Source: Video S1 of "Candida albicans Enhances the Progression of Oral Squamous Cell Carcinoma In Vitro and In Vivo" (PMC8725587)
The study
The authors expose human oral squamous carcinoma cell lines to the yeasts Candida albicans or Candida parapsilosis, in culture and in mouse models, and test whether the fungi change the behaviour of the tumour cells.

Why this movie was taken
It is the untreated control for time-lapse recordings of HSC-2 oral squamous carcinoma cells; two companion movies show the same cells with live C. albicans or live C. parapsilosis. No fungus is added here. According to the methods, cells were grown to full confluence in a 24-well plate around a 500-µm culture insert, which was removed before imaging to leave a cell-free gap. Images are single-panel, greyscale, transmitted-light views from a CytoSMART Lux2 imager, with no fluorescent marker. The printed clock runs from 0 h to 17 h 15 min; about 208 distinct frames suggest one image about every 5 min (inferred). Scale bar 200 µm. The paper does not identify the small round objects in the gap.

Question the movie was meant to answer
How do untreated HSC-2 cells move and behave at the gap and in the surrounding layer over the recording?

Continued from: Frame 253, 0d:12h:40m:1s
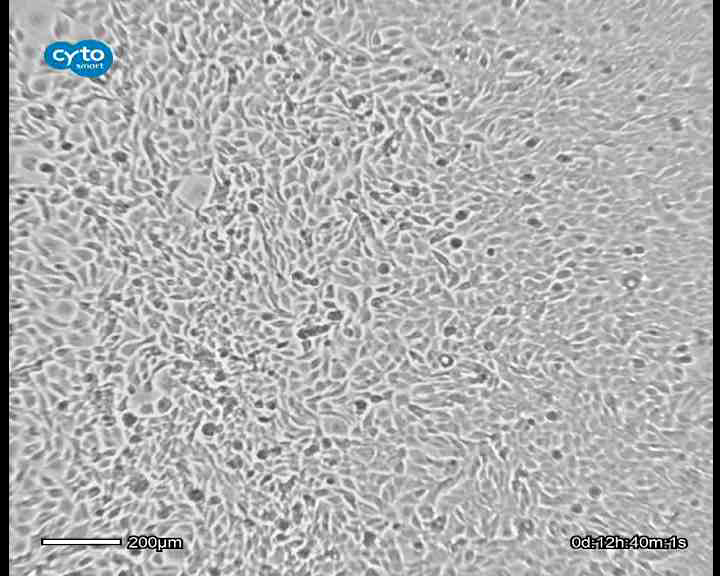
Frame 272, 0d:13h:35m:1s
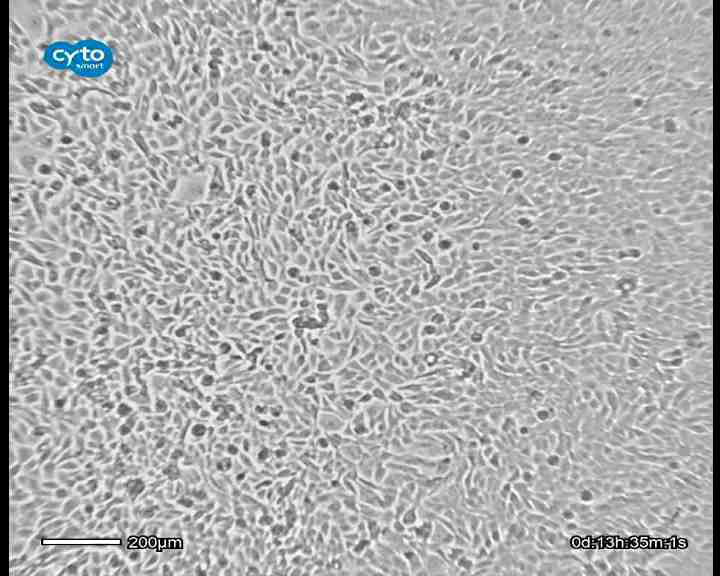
The HSC-2 layer is now losing speed, and the opposing sheet has stopped pressing inward. In 55 min, cells midway back in the mobile sheet move about 20-37 µm, against 35-48 µm over the previous interval, and distant cells only about 8-18 µm. In the opposing sheet most cells, including the large rounded cell, are carried about 15-30 µm away from the seam, and only the outermost ones are nearly still. With both sheets now moving the same way, squeezing at the seam has weakened. Crowding, maturing adhesion or fading polarity could slow the layer, as could the evening-out of any pressure difference between the sheets. The dark clump shifts about 20 µm, mostly along the seam, while a trailing dark cell catches up and turns it into an L shape, so local piling-up persists.

The pale patch lower down fills by about 13 h 10 min as neighbours cover it, whereas the large flat cell barely moves and narrows slightly. Near the upper seam, a dark cell gives way to bright, irregular bodies around 13 h 10 min, possibly blebbing or extrusion; I see no convincing division.

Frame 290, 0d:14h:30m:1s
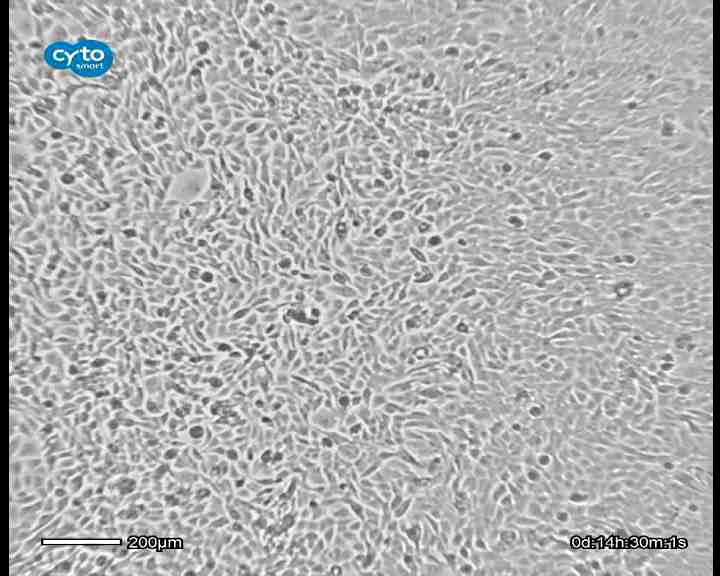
The HSC-2 layer now drifts largely one way, with even the outermost cells of the opposing sheet carried outward. In 55 min, several dark cells in its upper half move about 20-30 µm away from the seam. Cells midway back in the mobile sheet travel a similar 20-30 µm in that direction, and distant ones about 5-16 µm. Similar speeds on both sides would limit further squeezing at the seam, while slower distant cells still leave the layer behind stretched.

The drift is not uniform. The large flat cell stays in place while neighbours shift past it, and widens to roughly 100 µm with angular corners; the large rounded cell lower down, which moved 28 µm before, nearly stops. Firm local adhesion probably holds such cells, and their stillness argues against simple stage drift. The dark clump moves about 25 µm and folds from an L into a shorter bar, so cells near the seam still rearrange. I see no convincing division.

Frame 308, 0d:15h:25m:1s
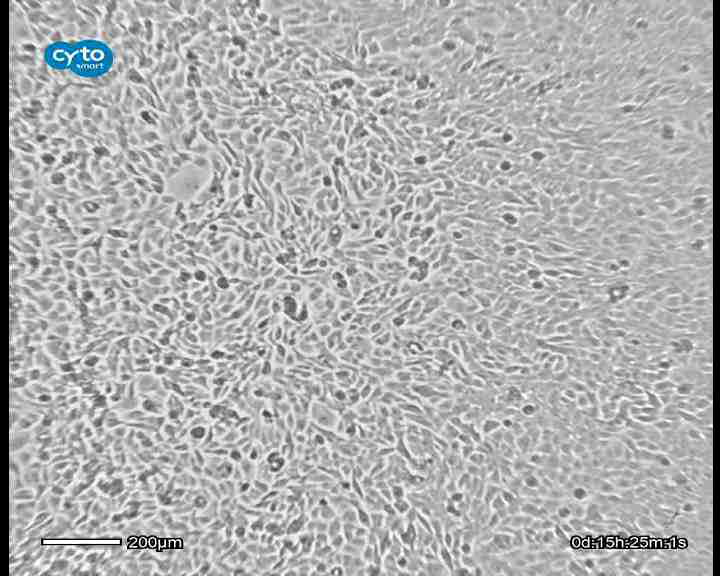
The HSC-2 layer is still drifting past the closed seam, but the slowing is one-sided. In 55 min, cells midway back in the mobile sheet move about 10-20 µm, against 20-30 µm over the previous interval, and distant ones mostly under 10 µm, while the upper and middle parts of the opposing sheet keep moving about 15-35 µm outward, fastest in its outer part. Leading tissue that outruns the tissue behind is extended rather than squeezed. Consistently, a pale, flattened area opens lower in the opposing sheet, and the large flat cell spreads further, to about 120 µm, while staying put. The large rounded cell lower down is also still, as expected if both are firmly anchored. Fading pressure, maturing adhesion or fading polarity could slow the mobile side; these cannot be separated here.

Local rearrangement continues: the dark clump turns from a bar lying across the seam to a curved shape along it. One cell in the opposing sheet becomes dark and round by 14 h 55 min and remains so for 30 min. It may be entering mitosis, but I see no daughters, and extrusion or death remains possible.

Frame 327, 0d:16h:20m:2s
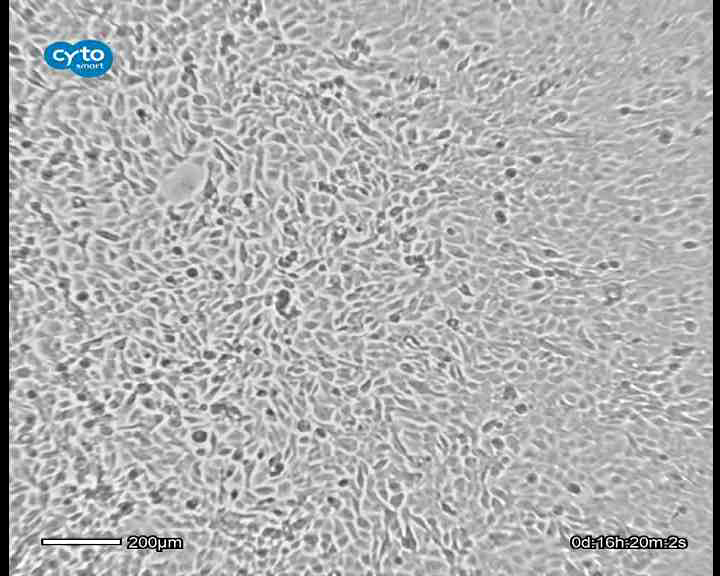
The HSC-2 layer keeps its slow drift past the closed seam, with the opposing sheet now moving clearly more than the sheet that first pushed it. In 55 min, most cells midway back in the mobile sheet move about 5-15 µm and distant ones hardly at all, while upper and middle cells in the opposing sheet go roughly 15-35 µm outward, fastest far from the seam. A push from the mobile side alone would not give this pattern, so residual tension, or traction by the outer cells themselves, probably contributes. The large flat cell slides about 15 µm outward and spreads to about 130 µm, so its anchorage is not absolute and it is under no lasting compression; the large rounded cell lower down stays put.

Neighbours still exchange space: flattened areas in the lower opposing sheet largely fill by 16 h 20 min, so the stretching there was temporary. The dark clump moves about 20-25 µm outward and becomes narrower. Near the upper seam, a group of small round bodies becomes conspicuous, possibly from extrusion, death or division; I see no clear daughters.

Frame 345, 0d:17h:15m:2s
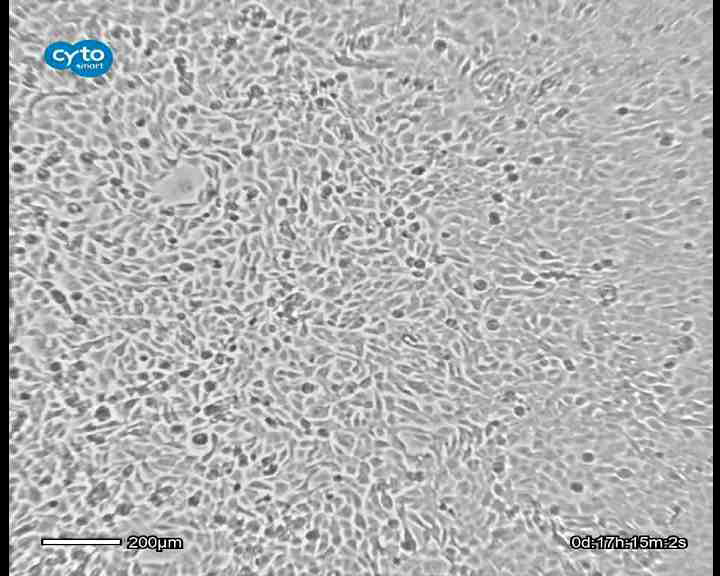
The closed HSC-2 layer ends as a continuous sheet that is slow but not arrested. In 55 min, most cells in the formerly mobile sheet move under 10 µm and many distant ones hardly at all, while cells in the opposing sheet still travel roughly 5-20 µm outward. Cell density, higher in the formerly mobile sheet when the gap closed, now looks nearly even, so any pressure difference that drove the flow may be spent; stronger adhesion and fading polarity could also damp it. The large flat cell drifts only about 5 µm but is now about 140 µm long, more than twice its area at about 11 h 45 min, so cells can spread within the closed layer. The large rounded cell stays put.

The dark clump loosens by 16 h 40 min and is reduced to small scattered bodies by 16 h 50 min, without leaving a hole. It was probably a loosely attached or dying group lying on the layer, so its speed was a poor measure of sheet flow.

Several cells in both sheets become dark and round, some persisting for 25 min. Mitotic rounding is plausible, but I see no convincing daughters. Without yeast, then, these cells close the gap mainly by collective migration, with few separate cells and continued flow after contact.

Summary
HSC-2 carcinoma cells close a gap mainly by collective migration: edge cells advance into free space, and followers move with them. After insert removal (0 h, gap about 620 µm), the margins start slowly, then advance as joined fronts that speed up from roughly 40 to over 55 µm/h by 4 h 55 min. From about 3 h many followers become spindle-shaped. A few cells separate or stay tethered by thin links, and one crawls across the gap, at times faster than 300 µm/h. Local bridges join the sheets between 5 h 35 and 5 h 55 min; one is lost, but the last pockets nearly fill by 7 h 15 min.

Contact does not stop movement. At first both sheets keep flowing toward the seam at similar speeds (roughly 50-60 µm/h), and cells there become small and narrow, probably from compression. From about 8 h the seam is pushed into the slightly slower, less dense sheet. The line where the flows meet then travels outward through that sheet, until by about 14 h 30 min nearly the whole layer drifts one way. The pushing side then slows more than the other, to mostly under 10 µm per 55 min by 17 h 15 min. Crowding, adhesion, fading polarity or loss of a pressure difference could explain this; division was only suggested.

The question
Untreated HSC-2 cells migrate mostly as cohesive sheets, close the gap within about 7 h, then continue flowing and rearranging as a slowing continuous layer. Cell shape varies with place and time, but there is no lasting, layer-wide change to separate spindle cells.

The movie answers this clearly for gap closure (0 h to 7 h 15 min; nearly closed at 6 h 35 min) and for continued movement (9 h 35, 12 h 40 and 17 h 15 min). It answers only partly for division, death and adhesion, which need markers. It is one field, with no yeast-treated comparison here, so it cannot show variability or whether fungi change this behaviour.

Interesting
1. Two sheets of the same cells first balanced each other, then one displaced the other by roughly 200-300 µm as a reversal of flow spread outward. In colliding MDCK sheets, the denser one displaces the less dense (PMC9276766), and the displacing sheet here was roughly a fifth denser. I am confident of the flow, less of its cause. Velocity mapping with traction force microscopy, using sheets seeded at known densities, would test this.

2. A large flat cell stayed nearly still while neighbours streamed past until about 9 h 35 min, then was displaced roughly 100 µm outward by the end. It shrank until about 11 h 45 min and then more than doubled its area. It could be strongly adherent, polyploid or senescent. Its slow movement and spreading are clear; its identity is a guess. Nuclear labelling, DNA content, a senescence assay and paxillin staining would help.

3. Dark rounded cells were common in the closed layer; some persisted without visible daughters, and a few gave way to pairs. Crowding might promote extrusion or death, or these cells might be in mitosis. I am confident that some cells round, but not why. Histone-labelled nuclei, a caspase reporter and confocal side views would separate these possibilities.

